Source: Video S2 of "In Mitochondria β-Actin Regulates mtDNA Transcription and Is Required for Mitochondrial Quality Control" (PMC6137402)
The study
The authors compare mouse embryonic fibroblasts (MEFs) from wild-type (β-actin +/+) and knockout (β-actin −/−) embryos, and test whether β-actin matters for mitochondria.

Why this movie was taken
To view mitochondria in living, otherwise untreated cells of both genotypes. Cells were stained with 200 nM MitoTracker Deep Red for 30 min, then washed into fresh medium and imaged. The authors chose this dye because it accumulates in mitochondria regardless of membrane potential. Shown in greyscale; bright signal is the dye. Left panel WT, right panel KO, different cells. The printed clock runs from 00:00 to 06:27 (units not printed, probably min:s; about 6.6 s per frame over 60 frames). Scale bars 15 µm.

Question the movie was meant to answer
What do the mitochondria look like in living cells with and without β-actin, and do they change during filming?

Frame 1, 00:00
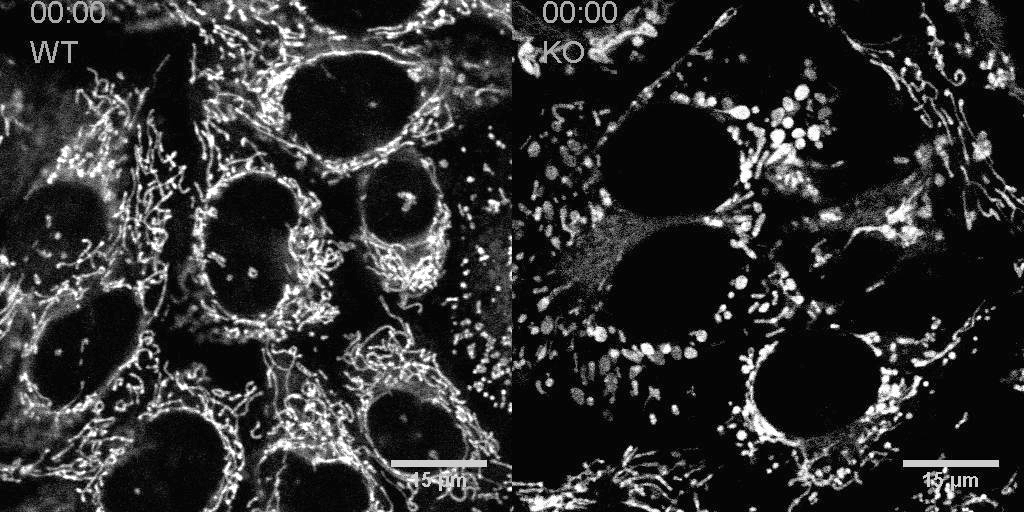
Mouse fibroblast mitochondria form a network that is continually remodelled: mitofusins and OPA1 join tubules, Drp1 divides them, and they travel mainly on microtubules. Work in other cells shows actin assembling at division sites and helping Drp1 constrict the membrane, while nuclear β-actin also influences gene expression through chromatin remodelling. Losing β-actin could therefore act on mitochondria directly or through altered expression, and filming living cells avoids fixation artefacts. MitoTracker here reports where mitochondria are and their shape; its brightness should not be read as membrane potential.

Most wild-type cells hold long, thin, branching mitochondria packed around the nucleus and reaching outward, as expected if fusion keeps pace with division. One cell at the edge has mostly dots, so the wild type is not uniform. In the knockout, the cells around the two large central nuclei carry short rods and swollen, rounded mitochondria, some about 2 µm across, several times a tubule's width; one by the upper nucleus still has a thin tail. Neighbouring knockout cells retain slender tubules, so the defect varies between cells. Rounding suggests matrix swelling as well as fragmentation, perhaps from osmotic or energetic stress. A single frame cannot say whether this is stable or progressing, and MPP+ exposure is not fully excluded.

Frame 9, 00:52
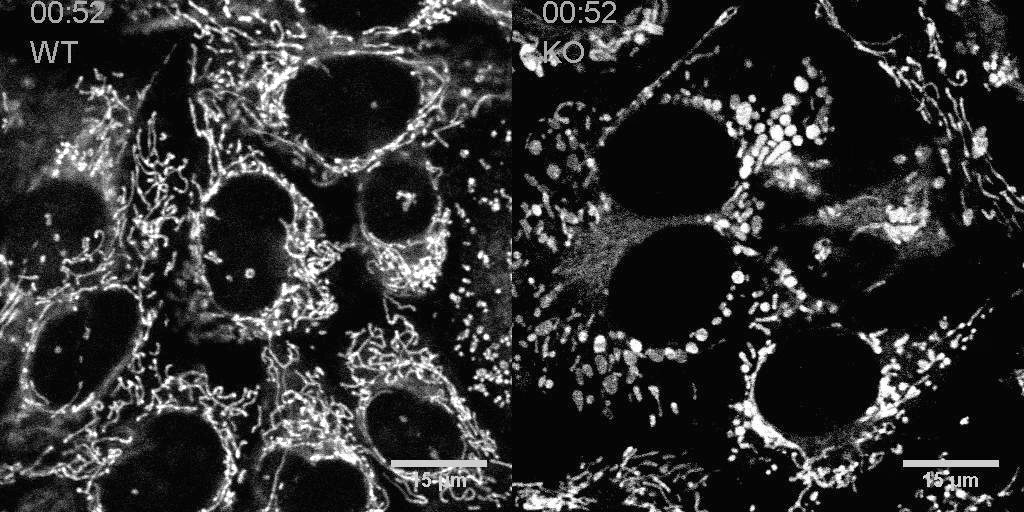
Over this first minute most mitochondria in both genotypes change place more than form, but a few knockout ones are already remodelling. Wild-type tubules bend, slide and swap neighbours around nuclei that barely move, so this is organelle traffic rather than cell migration. It probably combines motor-driven pulling on microtubules with passive jostling, and the network neither collapses nor visibly fragments. The dotted wild-type cell also stays dotted.

In the knockout, the swollen mitochondria beside the upper nucleus shift and crowd together while staying round. In the cleft between the two nuclei, however, one rod about 4 by 0.9 µm keeps its width until 00:26, then becomes a dimmer oval about 3 by 1.8 µm by 00:52. A rod turning end-on would not double its width, so this one is rounding or swelling. In the lower knockout cell, a tubule about 8 µm long in the tapering extension comes apart into separate pieces between 00:26 and 00:39, a likely division. Absence of β-actin therefore abolishes neither mitochondrial movement nor, probably, division, and most of the swelling predates filming.

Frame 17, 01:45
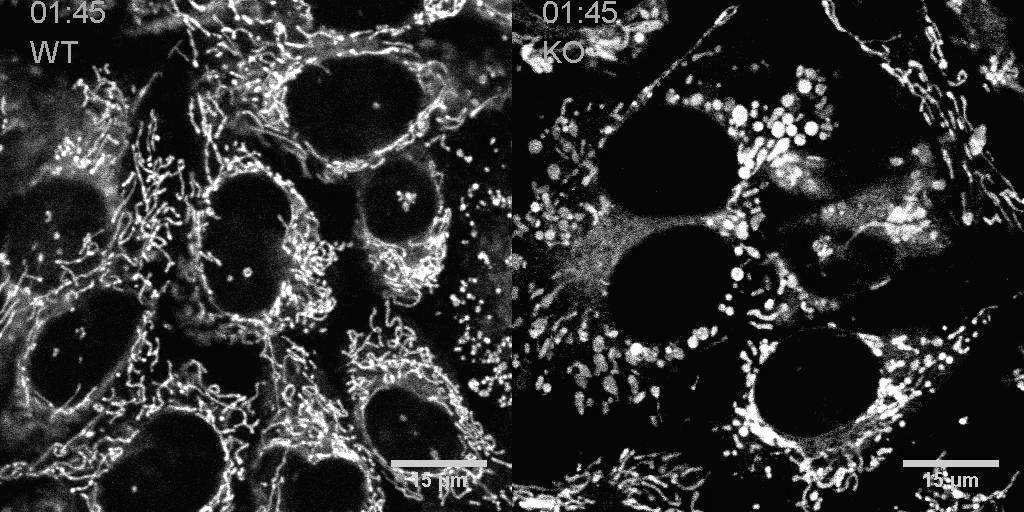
Both genotypes go on moving their mitochondria, and most keep their form. In the knockout, the spheres beside the upper nucleus shuffle yet stay round, and the thick rods among them stay rods. Spheres that slide past one another and separate must be distinct organelles, probably with swollen matrices, rather than bulges on one tubule. The mitochondria in the cleft between the nuclei look plumper than at the start, and the rod that widened there has not slimmed again. In the lower knockout cell, the tapering extension now holds mainly short pieces and dots where a long tubule lay. So part of this population is changing form, not only position. Spheres along the lower nucleus only shuffle, perhaps confined between it and surrounding structures.

Net-like staining runs unbroken between the two nuclei, probably dye in other membranes such as ER. It is about 60% brighter than at the start, while the nuclei stay dark. The two nuclei may share one binucleate cell, but no plasma membrane marker confirms it.

Wild-type tubules keep bending and rearranging without obvious fragmentation.

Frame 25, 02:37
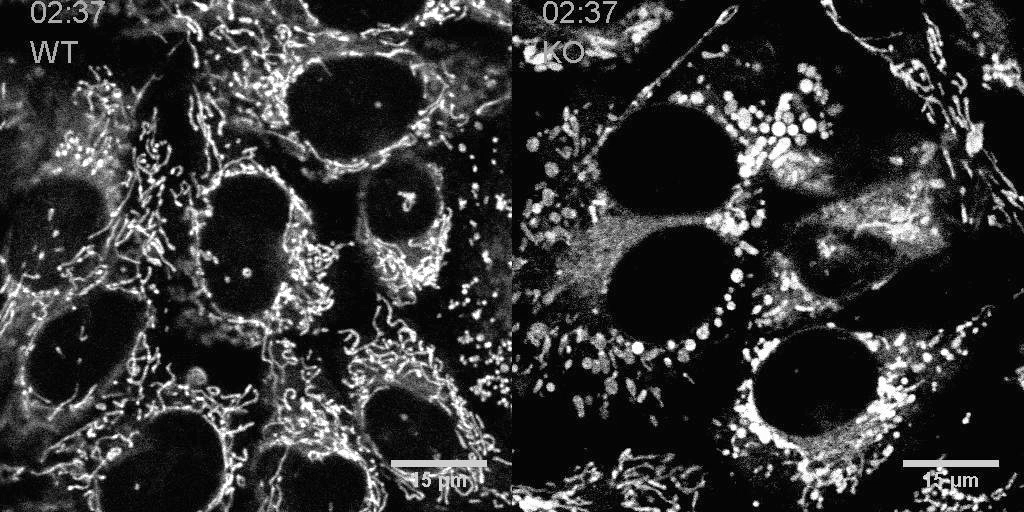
Dye outside the mitochondria is increasing in the knockout cells. By 02:37 the net-like staining between the central nuclei is nearly twice as bright as at the start, and the cytoplasm of the lower and neighbouring cells grows hazier too, while nuclei and cell-free areas stay dark. The dye could be moving into ER-like membranes as mitochondria become stressed. In other fibroblast-like cells, strong illumination of MitoTracker-stained mitochondria gives a reticular background before swelling and rounding (PMC8161535). Out-of-focus light could contribute, but isolated spheres beside the upper nucleus stay sharp and about 2 µm wide.

The file of spheres that has bordered the lower nucleus since the start becomes fuller and more evenly spaced. I see no rod divide to form it, so movement into place or into the focal plane explains it. Its contact with the nuclear edge fits confinement in a narrow strip of cytoplasm.

Wild-type tubules keep bending. Around the upper wild-type nucleus they look shorter and sparser, with about 14% less tubule length in view. A dim, rounded body about 3 µm wide appears between lower wild-type cells; its identity is uncertain.

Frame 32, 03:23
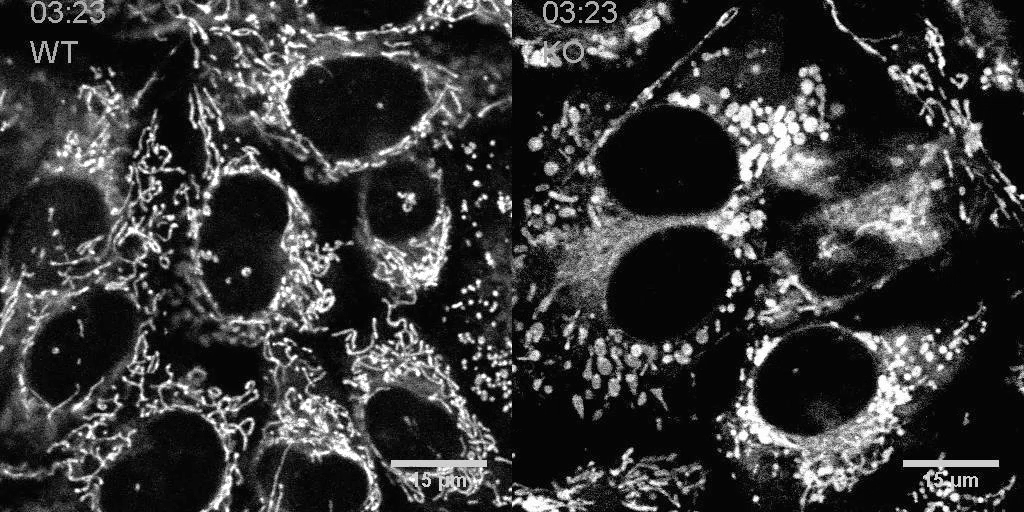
The knockout's row of mitochondria along the lower central nucleus thins gradually rather than breaking up. About five bodies remain resolved on the side facing the neighbouring cells at 03:23, down from about eight at 02:37, and the large sphere nearest the cleft stays put. The others probably slid along the nuclear edge or left the focal plane; I cannot follow one dividing or shrinking. Beneath the nucleus, plump ovals still point away from it, so some spheres may be similar bodies seen end-on.

The thick rods beside the upper nucleus persist among the spheres, arguing against wholesale rounding over these 46 s. In the lower knockout cell, mitochondria between the nucleus and the tapering extension are now plump, separate bodies in a hazier cytoplasm. Haze between the central nuclei has also climbed to about 2.2 times its starting brightness, so dye redistribution continues.

Wild-type tubules curl into loops, and around the upper nucleus more of them are short rods and dots. Long tubules remain elsewhere. Motion itself does not produce the knockout's swollen form, but the wild-type network is no longer simply unchanged.

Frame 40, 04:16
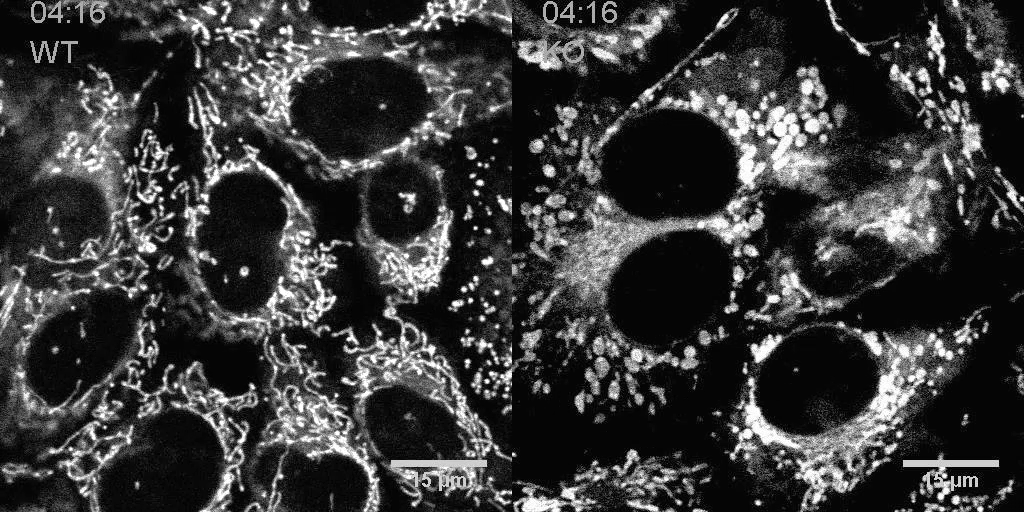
A knockout mitochondrion now rounds up in full view. On the far side of the central nuclei, a separate rod about 5 by 1.3 µm at 03:49 shortens and widens to about 3.3 by 2.0 µm by 04:16 while its projected area barely changes. A rod tilting end-on would not widen, so this is a true change of shape, with no division needed. Uncoupled mitochondria in other fibroblasts likewise shorten along their long axis into spheroids without fission (PMC5762872). Loss of membrane potential is one possible trigger here, though this dye cannot report it. Two established spheres nearby keep a diameter of about 2 µm, so they had finished swelling.

At the mouth of the cleft, the bright cluster loosens into separate round and oval bodies by about 03:43. The lower nucleus keeps a sparse row. In the lower knockout cell, the tip of the extension holds a thin loop while bodies nearer the nucleus stay plump.

Wild-type tubules bend and curl. Around the upper nucleus they remain shorter and sparser than at the start, with about a fifth less length in view at 03:49. Division or loss from the focal plane could explain that.

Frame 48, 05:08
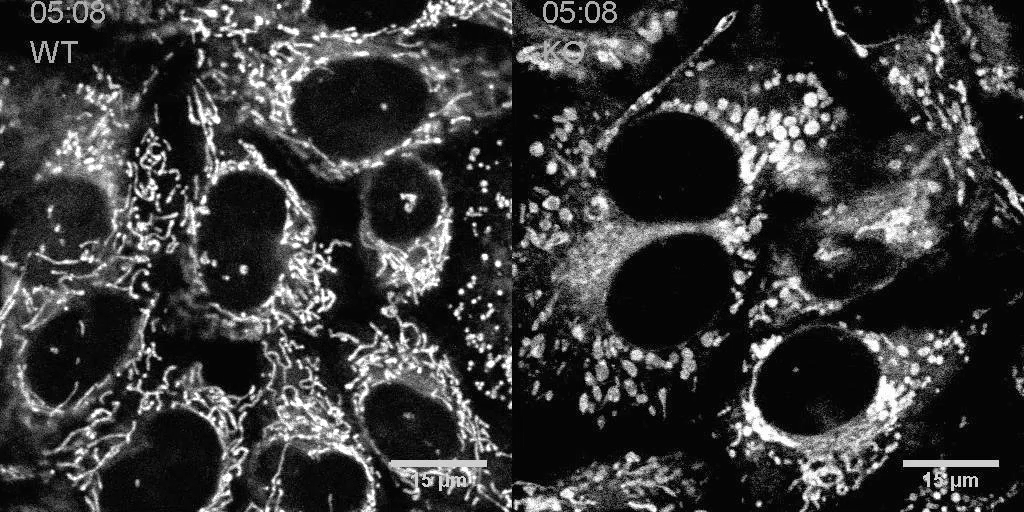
Both genotypes now show single mitochondria changing form. In the knockout, the rod that was shortening becomes an almost round body about 2.9 by 2.3 µm by 04:29, with a brighter rim, and holds that form to 05:08. It therefore did not simply pass through focus. The rim may mark an indentation or a thinned matrix, as in uncoupled mitochondria elsewhere (PMC5762872).

In the wild type, a tubule in the cytoplasm beside the upper nucleus has a thick end joined by a thin neck to its neighbour. The neck is visible at 04:35 and gone at 04:42, leaving a free rod and a separate remainder. This looks like division, though a neck dipping out of focus cannot be excluded.

Beside the knockout's upper nucleus, the packed spheres spread slightly and the outer ones form a loose chain, while thick rods persist against the nucleus. Rounding one mitochondrion at a time argues against an acute osmotic shock, which would probably act on all together. Haze between the knockout nuclei peaks at about 2.7 times its starting level near 04:42, then eases.

Other wild-type tubules keep bending, and the dotted cell stays dotted.

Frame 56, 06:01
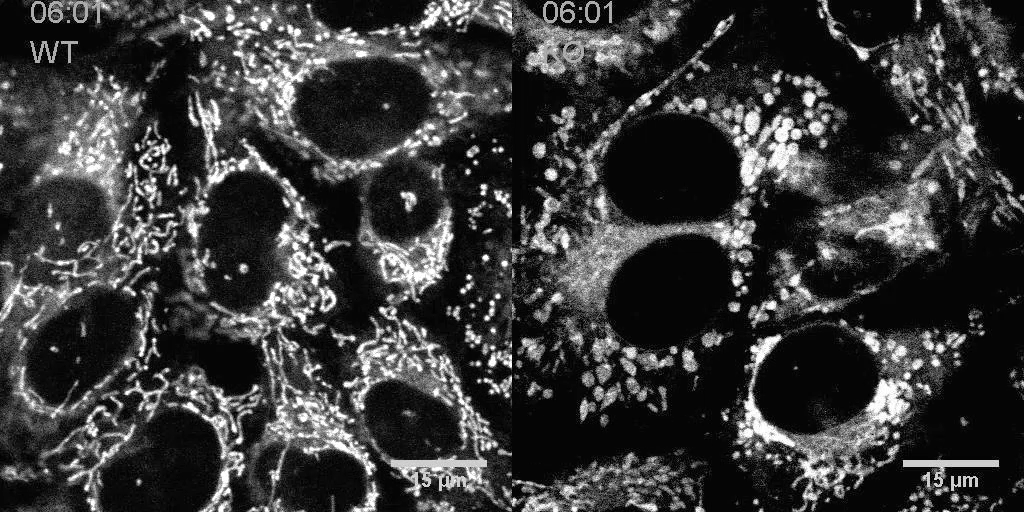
The knockout's mitochondria keep repositioning while those that rounded stay round. Beside the upper nucleus, the packed spheres part by about 05:28, and a thick oval and a slanting rod lie clearly among them through 06:01, probably brought into view by sliding or rotation. On the far side of the two nuclei, the rod that rounded up after 03:49 is still a sphere with a bright rim, so its change of shape lasts for at least these two minutes. Near it, a curved mitochondrion and its neighbours look ring-like around 05:35–05:41, then straighten. At the mouth of the cleft, a body about 2.5 by 1.4 µm at 03:23 is now nearly round, about 2.5 by 2.2 µm, so slower rounding occurs there too.

A sparse row of round mitochondria still borders the lower nucleus, which fits lasting confinement there. Haze between the nuclei eases slightly but stays more than twice its starting level.

Wild-type tubules near the central nucleus look more looped and chopped, and cytoplasmic haze is rising in several wild-type cells. Long tubules persist elsewhere, so any fragmentation is partial.

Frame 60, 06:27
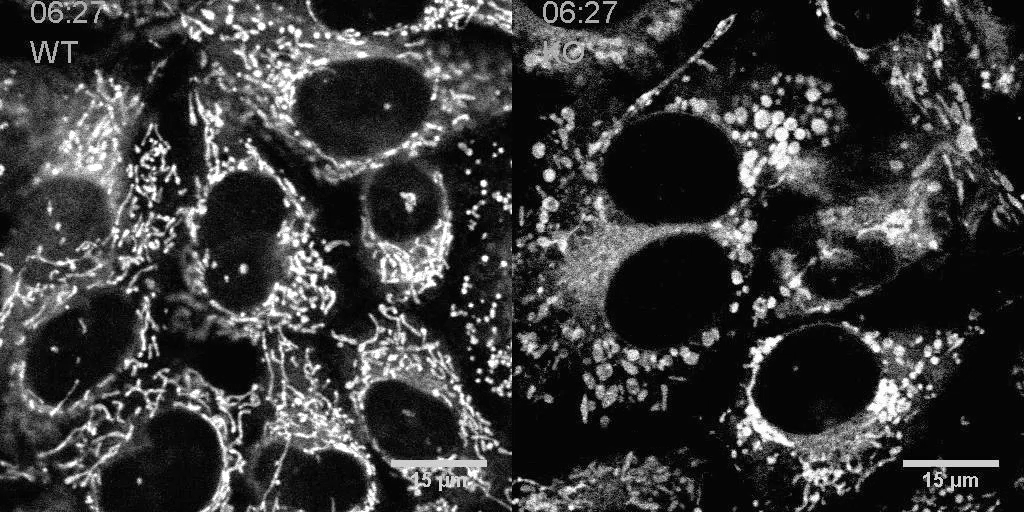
The knockout's mitochondria make one last rearrangement while its mixture of shapes persists. Beside the upper nucleus, a large oval becomes rounder by 06:14. The slanting rod among the spheres is still clear at 06:21 but gone by 06:27, when round profiles fill its place; a step that abrupt fits tilting or a focus shift. Thick rods remain against the nucleus.

Wild-type loops beside the central nucleus open into shorter-looking pieces by 06:27. I cannot trace each cut, and long tubules survive elsewhere. Still, wild-type tubule length in view is about 13% below its starting value and tubules are slightly thicker, so partial fragmentation or rounding is likely, with focus loss a possible contributor.

Over the whole movie, most of the knockout's swelling was established before filming, but some of its rods rounded during it. In other cells, blocking actin-assisted division usually elongates mitochondria (PMC4574297), so lost division alone poorly explains these forms; losing cofilin-1, which disassembles actin, instead fragments them in MEFs (PMC5680571). β-actin knockout MEFs also alter chromatin around genes of mitochondrial function (PMC8413440). This movie cannot separate these routes or fully exclude MPP+.

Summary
Fibroblast mitochondria keep their shape by balancing fusion, division and matrix volume while motors and cytoskeleton move them. At 00:00 most wild-type cells hold long perinuclear tubules, and one edge cell holds dots throughout. The knockout's central cytoplasm already contains spheres and thick rods, while neighbouring knockout cells keep slender tubules. Mitochondria shuffle in both genotypes; a file of spheres borders the knockout's lower nucleus throughout, fullest near 02:37 and sparser after 03:23.

Form changes too, one mitochondrion at a time. In the knockout, a cleft rod widens between 00:26 and 00:52, a tubule in the lower cell comes apart by 00:39, and a separate rod about 5 by 1.3 µm shortens into a rimmed sphere between 03:49 and 04:29 and stays round. Established spheres hold a diameter of about 2 µm. Wild-type tubules shorten gradually from the first minutes, losing about 13% of the length in view by 06:27, and one thin neck parts between 04:35 and 04:42. Haze outside the mitochondria rises early in the knockout, up to 2.7-fold near 04:42, and later in the wild type.

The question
The movie answers partly. The difference in form is clear in these fields: at 00:00 most wild-type cells have thin, branching networks, whereas the central knockout cytoplasm has short rods and swollen spheres, some about 2 µm wide. That swelling therefore began before filming. The sister movie's knockout field also shows swollen mitochondria in its first frame, although MPP+ had just been added. Both populations are mixed, so one field per genotype cannot show how common swelling is.

Mitochondria do change during filming. Besides constant movement, some knockout rods round up, and wild-type tubules become shorter and slightly thicker, although the original contrast remains. The followed rod widened as it shortened, so rotation does not explain it. The cause is unresolved. The movie cannot show how β-actin loss acts, and MPP+ is not fully excluded.

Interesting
1. Rounding and rising net-like haze occur together in both genotypes. Light stress is a plausible guess: illuminated MitoTracker-stained cells elsewhere develop reticular background, then swelling and rounding (PMC8161535), and uncoupled mitochondria shorten into spheroids without fission (PMC5762872). In the sister movie, filmed at 15 s intervals, wild-type haze rose similarly over a similar number of frames but more than twice the time, which fits dose per exposure, though its MPP+ and display scaling complicate that. Confidence is high for the change, low for the cause. Test with z-stacks, reduced light, unilluminated neighbouring fields and a genetically encoded matrix marker.

2. Two knockout nuclei remain closely apposed across apparently continuous cytoplasm. They could share a binucleate cell, perhaps after failed cytokinesis, since actin builds the contractile ring. Confidence is moderate for binucleation, low for a β-actin cause. Test with a membrane marker, binucleate counts, division movies and β-actin re-expression.

3. Several wild-type nuclear profiles contain bright dots or curved bodies, including a cluster persisting in the smaller nucleus; the two central knockout nuclei look nearly empty. Mitochondria could occupy nuclear grooves or lie above or below the nucleus, or the dye could mark nuclear structures. Confidence is high for the signal, low for its identity or genotype dependence. Test with lamin and mitochondrial-protein z-stacks, or electron microscopy.

